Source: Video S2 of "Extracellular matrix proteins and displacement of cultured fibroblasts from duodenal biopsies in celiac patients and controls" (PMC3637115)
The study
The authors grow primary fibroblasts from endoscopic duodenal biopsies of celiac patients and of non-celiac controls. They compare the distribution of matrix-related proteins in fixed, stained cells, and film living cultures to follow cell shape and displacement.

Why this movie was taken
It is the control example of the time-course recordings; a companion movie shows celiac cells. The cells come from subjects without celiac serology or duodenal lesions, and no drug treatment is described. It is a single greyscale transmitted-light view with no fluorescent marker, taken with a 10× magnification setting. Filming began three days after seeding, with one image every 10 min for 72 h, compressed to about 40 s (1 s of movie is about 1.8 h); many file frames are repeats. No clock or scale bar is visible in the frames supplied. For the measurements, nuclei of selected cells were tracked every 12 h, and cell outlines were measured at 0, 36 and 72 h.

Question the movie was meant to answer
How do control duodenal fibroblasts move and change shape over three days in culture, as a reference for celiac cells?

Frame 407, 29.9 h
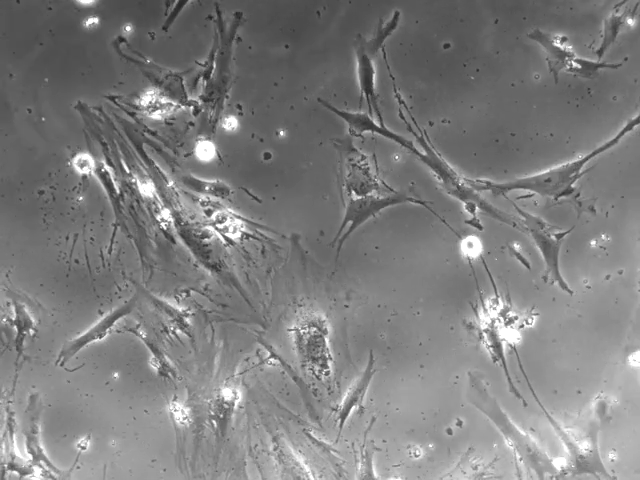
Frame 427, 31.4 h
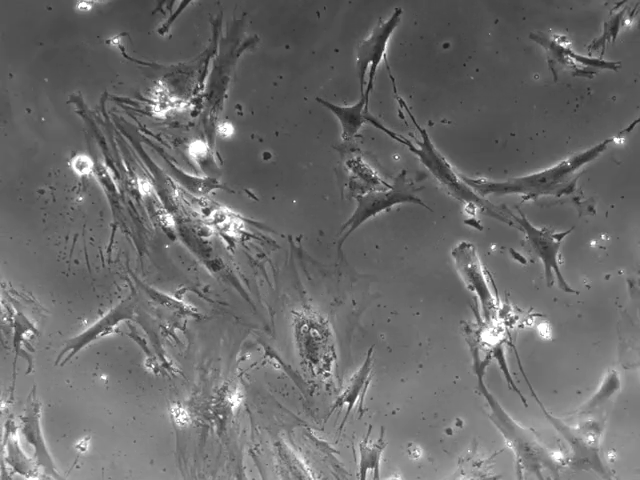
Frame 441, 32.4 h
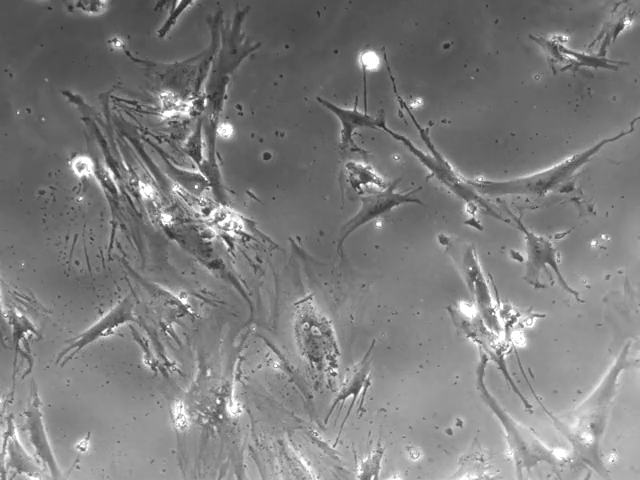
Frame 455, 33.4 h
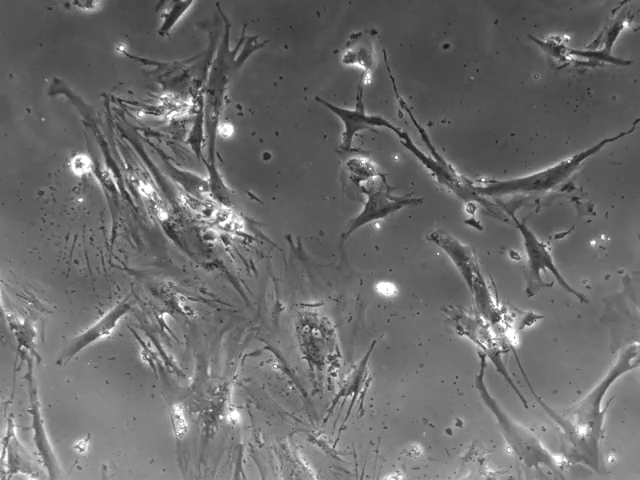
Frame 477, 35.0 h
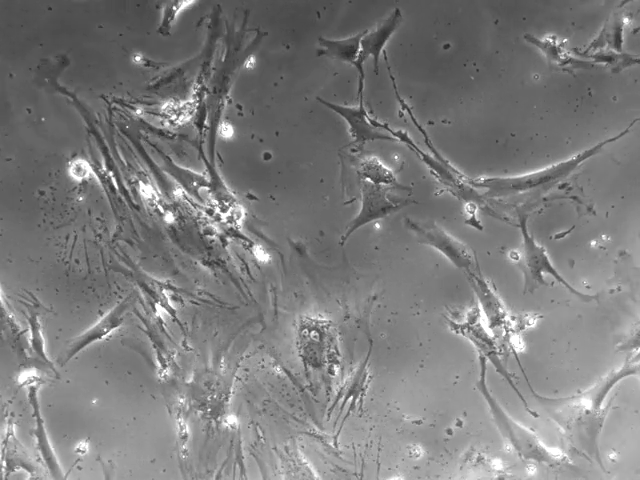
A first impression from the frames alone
An isolated fibroblast appears to found a small clone, giving a possible cell-cycle time and sister-to-sister spread. Seen: one compact cell is a sphere at 26.8 h and resolves into two elongated bodies from about 28 h. In what appears to be the same sparse group, one cell rounds at 48.2 h and another becomes bright and compact at 53.3-53.9 h. By 66-72 h several parallel spindles lie there. Inference: if the later two are daughters of the first division, their intervals are about 21 h and 27 h. Isolation makes this the best lineage in the field. Caveats: cells may enter across the field edge, and the 53 h event may be incomplete rounding.

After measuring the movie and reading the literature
Fibroblast corner group is not one clone
A fibroblast near the edge of the picture divides, but the next cell to divide there 21 hours later is a different neighbour that was already present, so only one daughter's cycle, about 27 hours, can be estimated.

The claim was that one isolated fibroblast divides at 27 h and its two daughters divide at 48 and 53 h. The events are in the pixels; the family tree is not. What cannot be tested comes first: one daughter leaves the field, there is no nuclear marker, and nothing here tests what sets cycle length.

In the top-right corner a bright-blob signal, normally near 36 px, exceeds 250 px only at 26.7-27.4, 48.3-49.0 and 53.3-54.0 h, so 3 of 3 roundings are real. Two are clear divisions. The third probably is: twin bodies appear and later slide apart as spindles, but a neighbour and debris overlap it.

The mother was not alone. A second cell lies at about (617,20) while she is a sphere at (569,61). A dark-body tracker followed backward from the 48 h divider arrives at that cell, and followed forward from that cell arrives at the 48 h divider. It touches the right daughter on the way, but every decoded frame of that contact shows two separate bodies. So 1 of the 2 supposed daughters is a different cell that was already there, and 21 h is not an interval between its divisions. This meets the first reader's own refutation condition.

The right daughter moves to the right edge at about 42-43 h; forward and backward tracks agree up to f553. A bright body at that edge at 44.9-46.1 h might be its division, but identity is lost. The left daughter probably stays until the 53 h rounding, giving about 26.6 h. Here the evidence is weaker: the backward track stays on the left cell to f397, whereas the forward track slid off its tail. An earlier optical-flow attempt failed on the right daughter and was dropped.

Rounding divisions occur elsewhere in this field and in the celiac movie, though the detector also takes non-dividing bright cells. Neighbouring divisions need no kinship. Lineages in the celiac movie were not traced.

The source paper used these films for displacement and shape. All four figures were opened; Figure 4A and 4C track five other cells, and no division time is given in the passages read. The nearest paper gives a population doubling of about 8 days for such biopsy fibroblasts; full lineages with 20 ± 4 h cycles and known sister correlation exist for marrow stromal cells.

Verdict: divisions real, clone and sister comparison not supported, one probable and ordinary cycle time left.

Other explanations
1. True clone, both later dividers sisters (21 and 27 h): about 2%. For: same corner and plausible times. Against: 48 h cell seen beside the undivided mother; forward and backward tracks agree; no merge in every decoded frame of the contact.
2. Right daughter divides off-field: a bright body at the right edge at f611-627 (44.9-46.1 h), about 17.6 h after division 1, might be it (about 25%). Identity lost at the edge; cannot be tested.
3. 53 h cell flattened without dividing: about 15%. For: overlap and debris. Against: twin bodies and later two spindles.
4. Debris or display flashes: under 2% for these three. Floaters exist, but these three begin and end as attached cells with retraction fibres.

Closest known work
PMC2695428 (opened, passages), nearest: fibroblasts from celiac and non-celiac duodenal biopsies, population duplication about 8 days in both. Same tissue source; bulk growth, no single-cell intervals. 
PMC13473582 (opened, passages): 32 human marrow stromal colonies with full lineages, mean division time 20 ± 4 h; states sister correlation known since the 1950s. Same question, different cells.
PMC6447157 (opened, passages): time-lapse lineages in marrow stromal colonies.
PMC6299096 (not opened, abstract): intermitotic times in a colon cancer line.
Left as new: at most one probable 26.6 h interval in one duodenal fibroblast; no sister comparison.

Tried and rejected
Optical flow: a static speck drifted only 3 px over 18.7 h, but it failed on the moving right daughter and ended on a process tip for the 48 h cell, so it was dropped and replaced by the two-direction dark-body tracker. That tracker agreed in both directions for 2 of 3 cells (48 h cell, right daughter) and disagreed for the left daughter. Whole-field bright-blob detector: 20 multi-frame events in the main movie, 14 in S1; it also takes a persistently bright non-dividing cell at (149,194), so it is not a mitosis count. Ten events per movie viewed; many, not all, become two cells. Searches found no open pedigree study of duodenal fibroblasts.

